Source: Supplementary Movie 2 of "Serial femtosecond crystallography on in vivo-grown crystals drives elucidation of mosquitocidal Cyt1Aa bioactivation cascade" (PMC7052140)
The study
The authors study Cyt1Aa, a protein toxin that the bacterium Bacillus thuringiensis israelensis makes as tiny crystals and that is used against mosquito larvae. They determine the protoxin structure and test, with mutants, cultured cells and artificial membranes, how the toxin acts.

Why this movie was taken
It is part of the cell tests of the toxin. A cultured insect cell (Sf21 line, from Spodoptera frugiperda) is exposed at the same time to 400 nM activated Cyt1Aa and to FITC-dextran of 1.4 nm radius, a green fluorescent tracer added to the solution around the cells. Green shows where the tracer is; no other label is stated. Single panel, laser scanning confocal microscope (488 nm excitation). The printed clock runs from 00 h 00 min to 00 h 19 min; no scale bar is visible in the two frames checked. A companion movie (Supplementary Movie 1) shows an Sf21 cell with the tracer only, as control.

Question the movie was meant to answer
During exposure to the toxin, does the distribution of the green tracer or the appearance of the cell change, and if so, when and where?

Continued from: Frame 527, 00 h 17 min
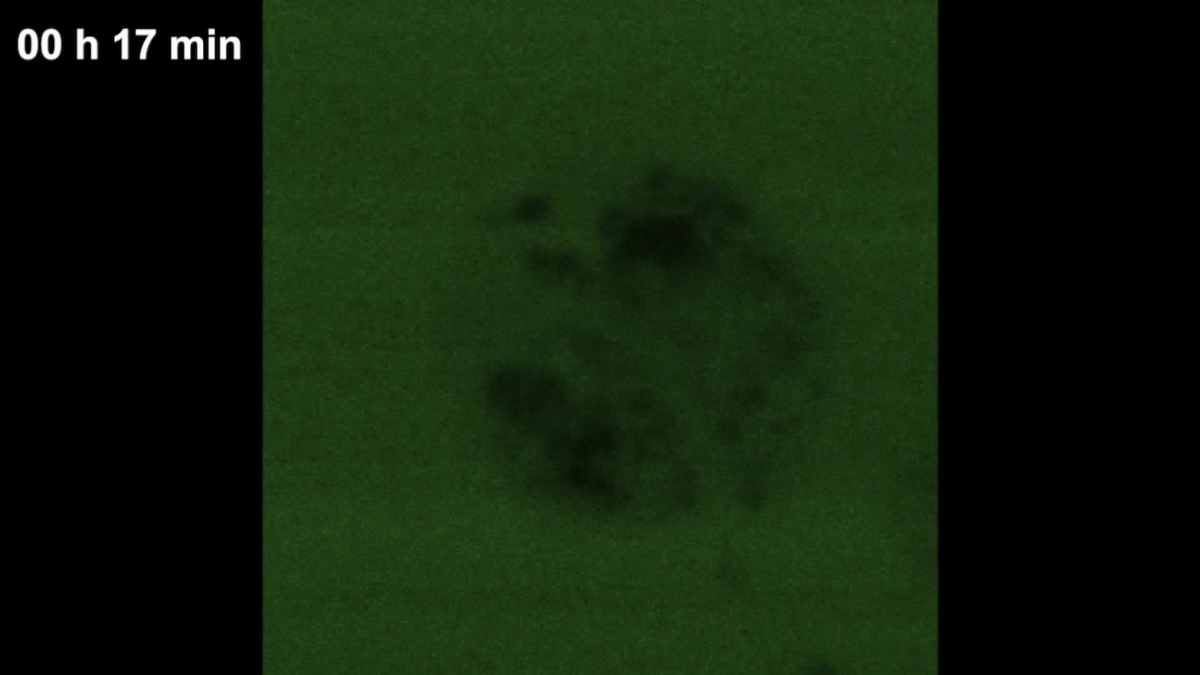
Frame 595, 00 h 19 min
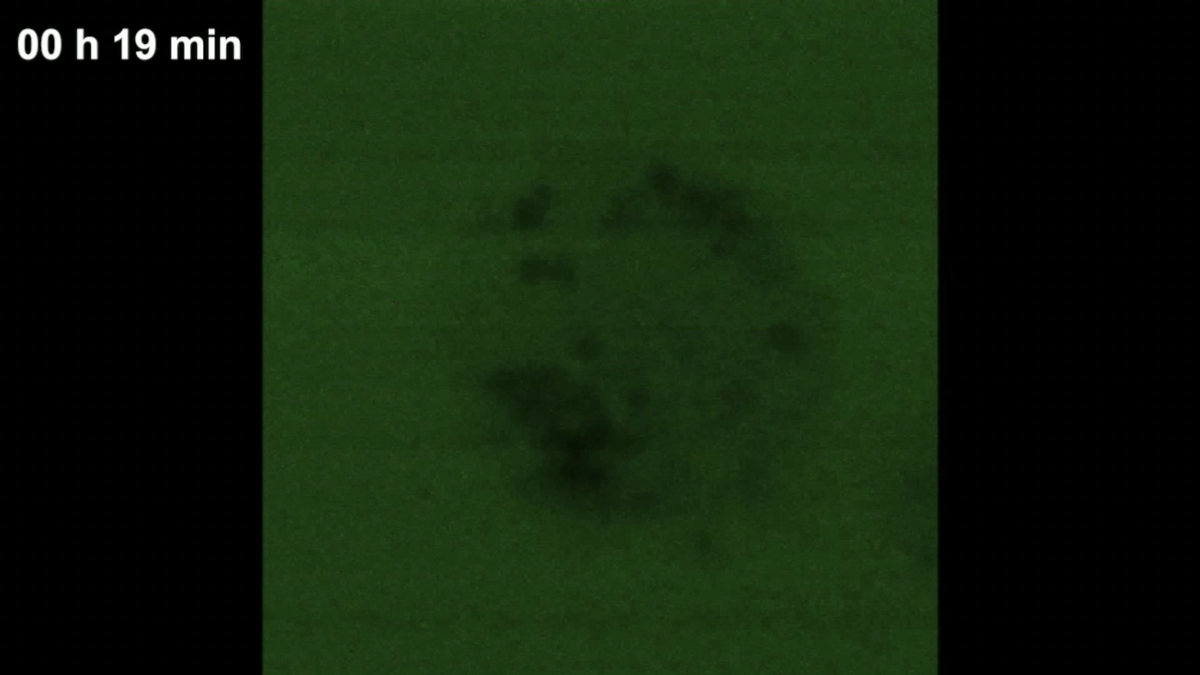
The permeabilised Sf21 cell loses its last view of the large vacuole-like body. Its dark core flattens to a narrow band against the cell edge by early minute 18, then fades within that minute, leaving cytosol-level FITC-dextran and an arc of small peripheral bodies. While the band lasts, a rounded area beside it holds as much tracer as the cytosol, bounded by a faint darker rim close to where the body's inner edge used to be. A permeabilised vacuole keeping its outline could look like this. So could organelles surrounding a vacuole that shrinks or slides out of the optical section, and this fits better with the dark core narrowing rather than brightening as a whole. One plane cannot decide. Nearby small bodies and the crowded group opposite persist, so a general failure of internal membranes is not evident. Some bodies become more distinct while others blur, which suggests organelles moving through the section or a slight focus shift.

Cytosolic tracer stays near the medium's level twelve minutes after the breach. The loss of the plasma-membrane barrier thus remains the clear response, probably due to Cyt1Aa, because Sf21 cells given tracer alone in the companion control keep it out for the same nineteen minutes; later organelle changes are less certain.

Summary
The Sf21 plasma membrane normally excludes a hydrophilic polymer of 1.4 nm radius, so FITC-dextran inside the cell reports openings at least that wide. Under activated Cyt1Aa, the cell stays tracer-free from minute 0 into minute 7. Its diameter meanwhile grows about 4-5%, but cells given tracer alone grow at least as much, so this is not a toxin effect that the movie can show. Within minute 7 the barrier fails abruptly: between scans about five seconds apart, dextran reaches roughly half the medium level in the cytosol, and within about 40 seconds it is close to its plateau, slightly below the medium. Little changes in cytosolic tracer from minute 9 to 19, as expected once the gradient is gone.

Internal bodies, probably vacuoles, other organelles or lipid droplets, still exclude tracer. The largest rounds up and grows until about minute 12, holds until late minute 14, recedes from minute 15 and is lost from the optical section during minute 18. Smaller bodies persist to the end. The cell contents do not visibly disperse, and no blebs appear while the cell border can still be traced.

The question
Yes, both change. Tracer distribution changes clearly: the interior excludes dextran at minute 0 and in the first minute-7 frame, contains it throughout the cytoplasm in the later minute-7 frame, and nearly matches the medium at minutes 15 and 19. Cell appearance changes more modestly: slight enlargement before entry, then rearranged internal bodies.

The movie answers clearly when tracer enters and where it goes, but only partly where the membrane fails, because no entry site is resolved. It shows one cell in one plane. The tracer-only companion supports attributing the breach to Cyt1Aa: its Sf21 cells exclude dextran for all nineteen minutes. Pores cannot be distinguished from detergent-like disruption. In other work, 260 nM Cyt1A released a somewhat larger dextran, about 1.9 nm in radius, from liposomes [PMC5064453], so passage of this tracer is no surprise.

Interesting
First, enlargement precedes dextran entry, but it does not reveal early ion leakage. In the control, two cells widen by about 6-9% by minute 7, and go on enlarging, without admitting tracer. Confidence that swelling alone does not breach the membrane is moderate, because few cells were seen, in a different field and touching neighbours. An ion indicator, matched osmolarity and an impermeant osmolyte would test whether the toxin adds ion leakage.

Second, a seven-minute lag ends in a breach completed between two scans, suggesting cooperative toxin assembly or rupture of a weakened membrane. A toxin-treated NIH cell in another companion movie also stays dark for some nine minutes before filling, more slowly. The timing is secure for this cell; the mechanism is a guess. Labelled toxin, dose series, several dextran sizes and osmotic protection across many cells would separate these ideas.

Third, the large internal body excludes dextran for about ten minutes after the breach, enlarging before it is lost from view. A vacuole may swell as the cytosol exchanges ions, then shrink, leak or slide out of plane; a faint rim around a tracer-level area near the end leaves late leakage open. Confidence in tracer exclusion is high, in vacuole identity moderate and in its fate low. Vacuole-membrane and lipid-droplet dyes with volumetric imaging would resolve this.

